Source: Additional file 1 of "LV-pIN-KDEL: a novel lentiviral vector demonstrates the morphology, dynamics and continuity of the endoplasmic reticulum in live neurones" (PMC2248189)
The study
The authors build a green fluorescent reporter, pIN-KDEL, intended to label the lumen of the endoplasmic reticulum (ER). It carries a signal peptide that directs it into the ER, an HA tag, GFP and a C-terminal KDEL motif for retention in the ER. They test it in cell lines, then deliver it to neurones and glia with a lentivirus.

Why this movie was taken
It is part of the first live-cell test of the reporter, in a simple cell line. COS-7 monkey cells were transfected with the pIN-KDEL plasmid (not the lentivirus) and filmed 48 h later, without any other treatment. Green is the GFP reporter in the ER lumen; no other marker is described. Single panel, 72 frames; the stated rate is 1 frame per second. No clock or scale bar is visible in the frames supplied. The paper does not say how much of the cell this field covers, or whether each frame is a single plane or a projection.

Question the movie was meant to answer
What does the labelled ER look like in a living cell, and does its shape change, or not, over the time filmed?

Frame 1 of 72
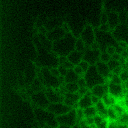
The ER of this COS-7 cell is spread through thin peripheral cytoplasm as a polygonal network, and its lumen is filled with pIN-KDEL. The signal peptide sends the GFP into the ER during translation, and KDEL receptors normally return escaped copies from the Golgi, so the signal reports where ER lumen lies and how much of it there is, not the membrane itself. From other work, reticulons and REEPs curve the membrane into tubules, atlastins fuse tubules into three-way junctions, and motors and growing microtubule tips pull out new tubules, so a healthy network is constantly rebuilt.

Here, slender tubules meet mostly at three-way junctions and enclose dark meshes of cytosol, which exclude the reporter. The meshes are wide and the tubules faint toward the outer side, probably the cell margin. They tighten toward a brilliant, nearly confluent region that is probably nearer the cell centre, where ER sheets, tightly packed tubules or simply thicker cytoplasm would all put more lumen in the light path. The tubules look largely connected, with no obvious breakup into vesicles, so expressing the reporter has not grossly disrupted this network. The following seconds will test whether these junctions and meshes hold or remodel in the untreated cell.

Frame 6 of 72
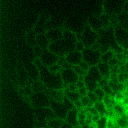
The ER is remodelling within seconds while staying a connected network, so this is rearrangement, not breakup. Some meshes keep their identity throughout, including the large elongated one beside the dense region, though their walls bend and their junctions shift. Near the lower margin, a flattened mesh stays open and deepens as its lower tubule tilts away from the upper one, gaining about half its area by the fifth frame. Its walls slide, so cytosolic space is redistributed between neighbours rather than squeezed out. Beside the dense region, in contrast, a round mesh becomes flattened and then gives way to smaller compartments, probably as tubules cross or fuse over it.

The dense region also becomes less confluent and more clearly perforated, suggesting that at least part of it is packed tubules or fenestrated sheet; a small focus change could contribute. Motors and atlastin-mediated fusion probably drive these changes, but neither is labelled. Small tubules moving through focus could mimic some losses.

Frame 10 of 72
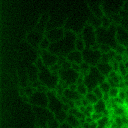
The ER keeps its overall network while individual connections are made and moved within seconds. Near the lower margin, a tubule appears along the inner side of a broad mesh within one second and persists, joining strands above and below and separating that mesh from a narrower one. A tubule could have extended and fused, or an existing one slid across or rose into focus; no growing tip is visible to decide. Toward the upper side, a small round mesh becomes elongated as its walls and junctions move, so junctions can slide without the ring collapsing. The large elongated mesh beside the dense region survives again, although it is skewed by its shifting borders.

The dense region keeps its most distinct hole, at the border of the brightest ER, in every frame of the interval, while a second one farther in is clear at first and grows hazy by the end. Passing changes in its overall brightness are mostly display scaling. Holes that differ in durability still fit fenestrated sheet or closely packed tubules. Cytoskeletal pulling and membrane tension probably drive this, while continued junctions would keep the lumen linked.

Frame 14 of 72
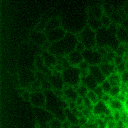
The ER is holding some partitions in place while meshes around them change shape. In the upper periphery, a curved tubule keeps an oval ring walled off from the broader mesh beside it. This wall was already present in the preceding seconds; it is faint at frame 10 and clearer from frame 11, so it is a lasting connection whose visibility varies, not a tubule newly grown across. Slight movement through focus would explain the faint moment. Just inward, an elongated mesh narrows and shortens to a small triangle, as expected if its junctions slide together.

The partition near the lower margin also persists, which favours a real connection over brief focus flicker. In the dense region, a small hole widens in a nearly confluent patch and lasts into the next second, while the neighbouring mesh broadens into a triangle. Sheet fenestration or separation of packed tubules could do this. The dense ER thus appears to be remodelling too, not only the peripheral tubules.

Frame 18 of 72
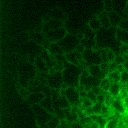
The ER keeps some small rings while losing larger gaps nearby, with changes on a scale of seconds. In the upper periphery, a small ring that was only faintly walled becomes sharply bounded within one second and lasts to the end. Tightening or a slight rise of its tubules into focus would explain this better than a new fusion. The oval ring with the curved partition also survives, which strengthens the case that this partition is a real connection.

In the dense region, the large triangular mesh is lost within about a second or two and gives way to smaller gaps, while two round meshes just above it hold their places. Remodelling is therefore local, not a shift of the whole field. A hazy patch above them clears to a distinct hole, probably a fenestra opening or tubules separating.

The long-lived elongated mesh is being divided by a strand, still incomplete, although a tubule above or below could mimic this. The peripheral tubules keep their signal and show no obvious fragmentation.

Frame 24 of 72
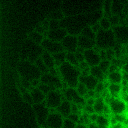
The ER is sending a new tubule across a broad mesh at the upper margin, and its lengthening can be followed. Nothing spans this mesh at frame 21. A faint strand reaches partway in from the outer side at frame 22 and farther at frame 23, and by frame 24 it is faintly traceable almost to the upright tubule opposite. Progressive lengthening from one side fits a tubule extending behind a moving tip, by motor sliding or on a growing microtubule, better than a whole strand rising into focus at once; a tilted tubule could look similar.

In the dense region, a small gap beside the brightest ER widens over several seconds into a large rounded hole that lasts to the end, and a second hole rounds out just outward of it. This gradual growth suggests a fenestra expanding or packed tubules being drawn apart. The two round meshes above stay recognisable although their outlines shift, so this is local.

The elongated mesh becomes more clearly partitioned midway, when a strand hanging from its upper border reaches across. The division weakens a little but remains to the end, so this looks like a lasting connection.

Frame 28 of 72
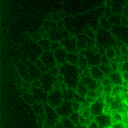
The dense ER is closing holes as well as opening them, so its perforations are transient. The large rounded hole that had widened beside the brightest ER flattens late in the interval and is then filled by hazy lumenal signal within about a second. The lower of the two round meshes above it shrinks more gradually and also fills, while the upper one stays open. Sheet spreading across the gaps or tubules crowding into them would explain this, although ER moving into focus from above or below could look the same. The next hole outward stays open and the one below it widens, which argues against a field-wide focus shift.

In the periphery, three narrow meshes in a row become rounder, while the elongated mesh bordering them shrinks into smaller compartments. Probably their shared tubules slid under membrane tension, reallocating cytosol between neighbours. The tubule that extended across the mesh at the upper margin now spans it from wall to wall in every frame and becomes more distinct, as expected if its tip has fused with the tubule opposite.

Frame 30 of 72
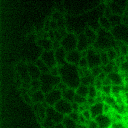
The dense ER is reopening into separate strands and holes within two seconds. A hazy, nearly confluent patch below the upper round mesh first shows gaps on either side of an upright strand, and a second later these are sharper, bordered above by a nearly straight strand that crosses it. Confluence that resolves into strands this fast fits closely packed tubules or a heavily fenestrated sheet better than a solid one, although a small focus change could reveal the same pattern. The two larger holes outward of the brightest ER persist, so opening is local.

In the periphery, small compartments between the large central mesh and its outer neighbour are lost, and that neighbour now tapers to a point at a shared junction. Ring closure, with junctions sliding together, would do this. A broad mesh below rounds into an oval, as membrane tension would favour. The signal of the dense ER stays level across these frames once display scaling is allowed for, so lumenal reporter is not being lost.

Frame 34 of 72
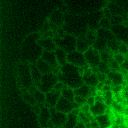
The ER is simplifying part of its peripheral network through what looks like ring closure. In frame 30 a small ring sits between two larger meshes above the large central mesh. It shrinks over about two seconds until, by frame 33, its neighbours share one wall topped by a clear three-way junction, which is still there a second later. This gradual loss fits junctions sliding together and squeezing out the enclosed cytosol, probably under membrane tension, better than a brief focus flicker.

Closer to the dense ER, hazy lumenal signal gives way to a widening oval hole beside the central mesh. The persistent hole next to the brightest ER gains a thin inner wall with a narrow slit behind it. That wall then disappears within the last second and the hole is broader, so the two gaps may have merged as the strand broke or slid aside.

The nearly straight crossing strand is lost, suggesting a brief connection, though it could have left focus.

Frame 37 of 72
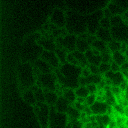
The ER is both adding and removing small rings, so partitioning and ring closure run side by side. Two rings form above the large central mesh, one in each of the two meshes that share the wall left by the earlier closure. In the inner mesh, a small ring appears in the upper corner by frame 36 and is still there a second later. In the outer mesh, the outer end is walled off over frames 36–37, directly against the central mesh. Tubules looping across and fusing could make both, though tubules rising into focus could too. Below the large central mesh, a tiny ring at a junction fills with hazy signal within about a second and does not return, as expected if its tubules collapsed together. At the upper margin, hazy ER resolves into a rounded mesh that lasts to the end.

In the dense ER, small gaps above the large hole fill into a nearly confluent patch, while the hole itself flattens and widens sideways. Its neighbour, outward of the patch, opens and gains a thin, straight wall. Sheet spreading or tubule crowding, balanced by pulling nearby, would explain this exchange.

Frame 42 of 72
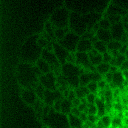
The ER is splitting and reshaping the large hole beside its brightest region. Lumenal signal crosses the flattened hole within one second, leaving smaller compartments. One of these widens into a rounded hole over the next three seconds, then narrows into an upright slit. The bright strand below it breaks up over the last few seconds and gives way to small rings. Tubules crossing and fusing, or sheet spreading and reopening, would explain this sequence; a focus change could add to it.

In the periphery, both recent rings above the central mesh persist. The corner ring is hazy at frame 39 but distinct again, in the same place, at frames 40–42, and the other stays walled off while its lumen-free centre shrinks. These partitions are therefore real connections that fade in and out of view. Below the large central mesh, a neighbour broadens, holds for about three seconds, then shrinks as small rings appear around it, and the central mesh contracts too. Toward the upper margin, a bent tubule gives way to a longer, nearly straight strand that reaches inward, probably pulled taut or extended along a microtubule. The lumen remains a network throughout, without obvious vesiculation.

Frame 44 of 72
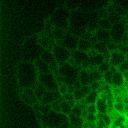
The ER loses connections in the periphery while opening and smoothing holes in its dense region. The nearly straight strand near the upper margin largely disappears within one second, leaving a hazy patch near its inner end. It could have retracted, snapped from its junction or left focus, so the link was brief. Between the central mesh and the upper network, the wall separating two neighbouring meshes fades by frame 43, and the broader combined mesh remains a second later. That fits a tubule breaking or sliding aside rather than ring closure, because the enclosed cytosol is pooled instead of squeezed out.

Within the brightest ER, a hole opens by frame 43 and then gains a smooth, rounded border, probably an expanding fenestra or packed tubules drawn apart by membrane tension. The neighbouring upright slit rounds into an oval, while its outer wall becomes a longer, continuous arch. Below the central mesh, hazy lumenal signal resolves into a small ring, so partitioning continues too.

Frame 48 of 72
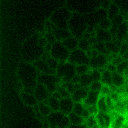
The ER is sealing one hole in its dense region while drawing out the walls of another, as peripheral rings keep closing. The smooth hole within the brightest ER fills with lumenal signal within one second and does not clearly reopen, so that fenestra, or gap between packed tubules, was brief. The neighbouring oval widens, then narrows as its outer wall straightens and sends a branch outward by frame 46. By frame 48 this wall is again a continuous arch, linked upward to a pointed junction. Pulling on a shared junction would stretch the walls this way, though no force is labelled.

Above the large central mesh, the small ring that was walled off about ten seconds earlier, and has been shrinking since, is a tiny pore at frame 46 and a solid bright junction at frame 47, which lasts through frame 48. The two meshes it separated round out. This fits ring closure, with lumen pooled at the merged junction.

Near the upper margin, the tubule that grew across the broad mesh some 20 seconds earlier still spans it and bows by frame 48. Its long survival shows that some connections are stable while others nearby turn over.

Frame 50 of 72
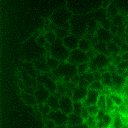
The dense ER is redrawing the walls of its holes, trading one long connection for several shorter ones. The tall outer arch seen at frame 48 no longer reaches its lower attachment as a distinct strand by frame 49, and the link from its top to the pointed junction weakens into a broader band of lumenal signal. Meanwhile the ragged inner border sharpens into a thin upright strand that persists to frame 50. A tubule separating from packed ER or a retreating sheet edge could leave such a strand. Farther inward, a vague gap becomes a distinct rimmed hole, so fenestrae or spaces between tubules are still opening. Below, a divided hole merges into one cavity by frame 49, probably as its partition breaks or slides aside.

In the periphery, the bright merged junction remains, supporting stable ring closure. The curved strand near the upper margin straightens, as tension would favour, and a faint, nearly straight strand runs toward the cell margin, possibly an extending tubule, though focus could reveal it.

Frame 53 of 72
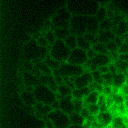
The ER is rounding off and enlarging some of its meshes, losing partitions as it does so. Beside the large central mesh, the wall of a small neighbouring ring fades over about two seconds, and by frame 53 one longer, flatter mesh occupies the space. This fits a tubule breaking or sliding aside, though leaving focus could mimic it. Nearer the dense ER, small compartments give way within a second to a broad mesh that persists. The bright merged junction also holds while the mesh above it rounds, as membrane tension would favour.

In the dense ER, the two upright strands stay about equally spaced, so they behave as stable tubules or edges. The inner rimmed hole changes outline but stays open, a small one opens above it, and the merged cavity below becomes round.

Near the upper margin, the long-lived tubule across the broad mesh swings from a slant to nearly level and meets an upright tubule, so its inner junction has slid without the connection breaking. Below it, a short side branch rises into the mesh and ends freely. In other work a free tubule end is unstable unless it fuses [PMC5021524], so this stub is a possible unfinished connection.

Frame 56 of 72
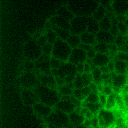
The ER is freeing a strand from its dense region, and this helps identify that strand. Of the two upright strands seen at frame 53, the outer one blurs and the slit between them hazes over, then both sharpen again by frame 56. Meanwhile a hole opens on the inner strand's other side, where signal had been nearly confluent, as the rimmed hole farther in fills. With gaps on both sides, this persistent strand is more likely a tubule, or a narrow bridge between fenestrae, than the edge of a retreating sheet. Below, the rounded cavity enlarges slightly while its inner neighbour fills, so opening is still matched by closure.

In the periphery, the long, flat mesh shortens as small rings form at its inner end, then deepens, probably through new cross-connections and sliding junctions. Farther below, an upright mesh becomes broad and low over about three seconds, a gradual reshaping consistent with membrane tension.

The level tubule near the upper margin is faint at frame 55 but still joins its neighbours on both sides at frame 56, so this connection holds. The free-ended stub below it bends at frame 54 and straightens again without reaching across, as an unanchored tip would.

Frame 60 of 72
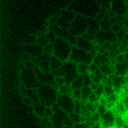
The dense ER is gradually closing one gap while nearby gaps fill much faster. The slit between the two upright strands shortens over about three seconds to a small, rounded pore as its bordering strands draw together. This supports mobile tubules or narrow fenestra bridges, and the steady shrinkage fits junction sliding better than a focus jump. The hole on the strand's inner side hazes over, while the cavity below gains an outward-upper lobe. Farther outward, a bright junction and the small rings below it become a hazy patch within about two seconds, through sheet spreading, tubule crowding or a local focus change. Above this patch, an upright strand seen by frame 58 persists between two meshes, as a stable connection would.

In the periphery, the merged junction still holds. The mesh beside it widens toward the dense ER, while the long mesh below narrows as its outer neighbour enlarges, so sliding walls are probably redistributing cytosolic space. A small ring at the lower margin appears only in frame 60, so its stability is unknown.

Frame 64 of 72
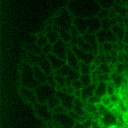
The dense ER is merging small gaps into larger ones while another part fills with lumen. Outward of the brightest ER, small compartments give way within one second to two holes separated by an upright strand. The outer one rounds and widens, as expected if partitions break or slide aside and membrane tension smooths the new border. Just below, a rimmed pore stays distinct through frame 63, then fills within one second, and the large cavity's outward-upper lobe also closes. Sheet spreading or tubule crowding could fill both, although the nearby holes staying open argues against a field-wide focus change.

In the periphery, the long-lived merged junction is drawn out into a short, bright upright strand by frame 62, and the rounded mesh above tapers toward it. A durable junction can therefore still be pulled into a new shape, probably by its connected tubules. The small ring at the lower margin is no longer distinct, so it was brief or left focus.

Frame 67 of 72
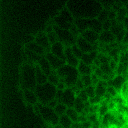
The ER is closing another ring, and this time the intermediate steps are visible. Between the large central mesh and the dense region, a small ring at frame 64 becomes a slit between two bright upright strands one second later. These draw together into a V by frame 66 and end as one bright junction at frame 67. Stepwise convergence favours junctions sliding together and expelling cytosol over focus loss, with lumen probably pooling where the tubules merge. The older merged junction, drawn into a strand before, is compact again, so its stretching was reversible. The mesh below it becomes broader and rounder, as tension would favour.

In the dense ER, two rounded pores are distinct at frame 66. One fills within a second while the other becomes an irregular gap, and the long-lived cavity below narrows and hazes. Farther up, a hole beside a long upright strand becomes darker. Fenestra turnover or shifting packed tubules could explain this exchange. The lower periphery divides into several rounded meshes by frame 66, which persist.

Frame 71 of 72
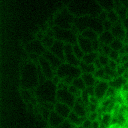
The ER is widening a hole at the outer border of its dense region that was already open. The hole looks narrowed and hazy at frame 67, regains a clear rim by frame 69 and is largest at frame 70, about half as big again as at frame 68, under a strong arched wall. It is slightly smaller but still open at frame 71. This fits a fenestra that breathes or packed tubules drawn apart and let go, with membrane tension probably smoothing the rim.

The bright junction left by the latest ring closure does not last. Small compartments replace it within a second, and an upright strand stands beside a small ring by frame 71. The merger was therefore brief, or frame 67 partly showed overlapping tubules, so the earlier closure reading was too firm.

The mesh below the older junction flattens, and a ring occupies space beneath it, probably through sliding walls. Above, a hooked tubule at frames 68–69 gives way to long, curved strands, consistent with extension or sliding. Outermost tubules near the lower margin fade, perhaps leaving focus, while the remaining network stays connected.

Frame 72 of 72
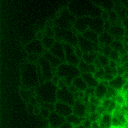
The ER is still remodelling in the last second, and the hole under the arched wall is already contracting. Lumenal signal hazes over its inner side and a small triangular compartment separates at its upper inner corner, leaving a smaller, rounder opening. Above it, hazy signal resolves into two meshes sharing a thin wall, while the next hole inward darkens and broadens and a rimmed hole clears within the brightest ER. Tubules crossing and sliding, or fenestrae turning over, fit this exchange, although one second cannot exclude a slight focus change.

In the periphery, an outer mesh gains a sharper, complete rim, and a small ring is distinct again near the lower margin, supporting focus loss for the earlier fading there. Below the upper margin, a short strand projects into a broad mesh without a visible far end, perhaps a growing or retracting tubule.

Over the whole movie, this untreated cell keeps a connected, reporter-filled ER without obvious fragmentation. Many rings and junctions turn over in seconds, but a few last for tens of seconds, such as the tubule that grew across the mesh at the upper margin and still spans it.

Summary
The reporter fills the ER lumen of this untreated COS-7 cell and shows a connected peripheral network of tubules around cytosolic meshes, grading into bright, dense ER probably nearer the cell centre. In other work, atlastins fuse tubules and curvature proteins stabilise them [PMC5021524], and motors and microtubule tips pull them [PMC7090928]. None is labelled here.

Over about 71 s, the network kept this layout while its connections changed. The pattern of the peripheral network correlated 0.80 with itself after 1 s, 0.51 after 5 s and 0.13 after 40 s, with no drift of the field. At the upper margin a tubule lengthened across a broad mesh at about 21–24 s and then spanned it to the end. Rings shrank and closed at about 29–32 s and 43–46 s; the second had been walled off at about 35–36 s, and its closure left a bright junction that was later stretched and became compact again by 66 s. Other walls vanished, pooling neighbouring meshes (about 42 s and 50–52 s). In the dense ER, holes opened, widened and filled: one widened over about 18–23 s and filled by 27 s, and another opened over about 57–62 s and was still open, though contracting, at the end. No obvious fragmentation appeared, and the lumenal signal did not decline once the separate brightness scaling of each frame is allowed for. Focus shifts could explain some brief changes, and all times rest on the stated frame rate.

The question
The movie answers this clearly for the labelled region. The ER appears as a polygonal tubular network joined to a dense, perforated region, and its detailed shape changes continually over seconds while its overall organisation persists. Frames 1, 24, 42, 56 and 72 show the same gradient with different meshes. Frames 21–25 show a tubule extending, frames 30–33 a ring closing, and frames 18–28 a hole widening and filling. It answers only partly what drives the changes and whether dense ER is sheet or packed tubules. Without a second ER marker or a comparison cell, it cannot show that the reporter labels all ER or leaves dynamics unaltered.

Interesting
1. The dense ER repeatedly opens and fills holes (frames 18–28, 42–48, 58–72). This could be a fenestrated sheet or a tight tubule matrix; in COS-7 cells, super-resolution imaging of a lumenal marker finds sheets with holes that come and go within a second, and packed tubules that conventional microscopy mistakes for sheet [PMC6314542]. I am fairly sure of the turnover, but unsure of the structure. Fast super-resolution volumes with a membrane marker, or correlative electron microscopy, would separate these from focus shifts.

2. Connections differ greatly in durability. The tubule at the upper margin lasted from about frame 24 to frame 72, and one merged junction from frame 47 to about frame 69; another junction, at frame 67, was replaced within a second. Below the long-lived tubule, a free-ended stub stayed unfused for more than ten seconds (about frames 49–65). Some junctions may be anchored to microtubules or stabilised by proteins such as lunapark. Confidence is moderate, because overlapping tubules could mimic the brief one. Two-colour imaging with tubulin or lunapark, then depletion, would test this.

3. Rings form and close, yet the mesh pattern and the network's outer reach stay broadly similar (frames 1–72). A model tested on COS-7 ER explains such a steady state by tension-driven loop shrinking balanced by new tubule growth [PMC11494354]. That this balance operates here is tentative, as rings were not counted. Tracking junctions and mesh areas, before and after nocodazole or atlastin loss, would test it.

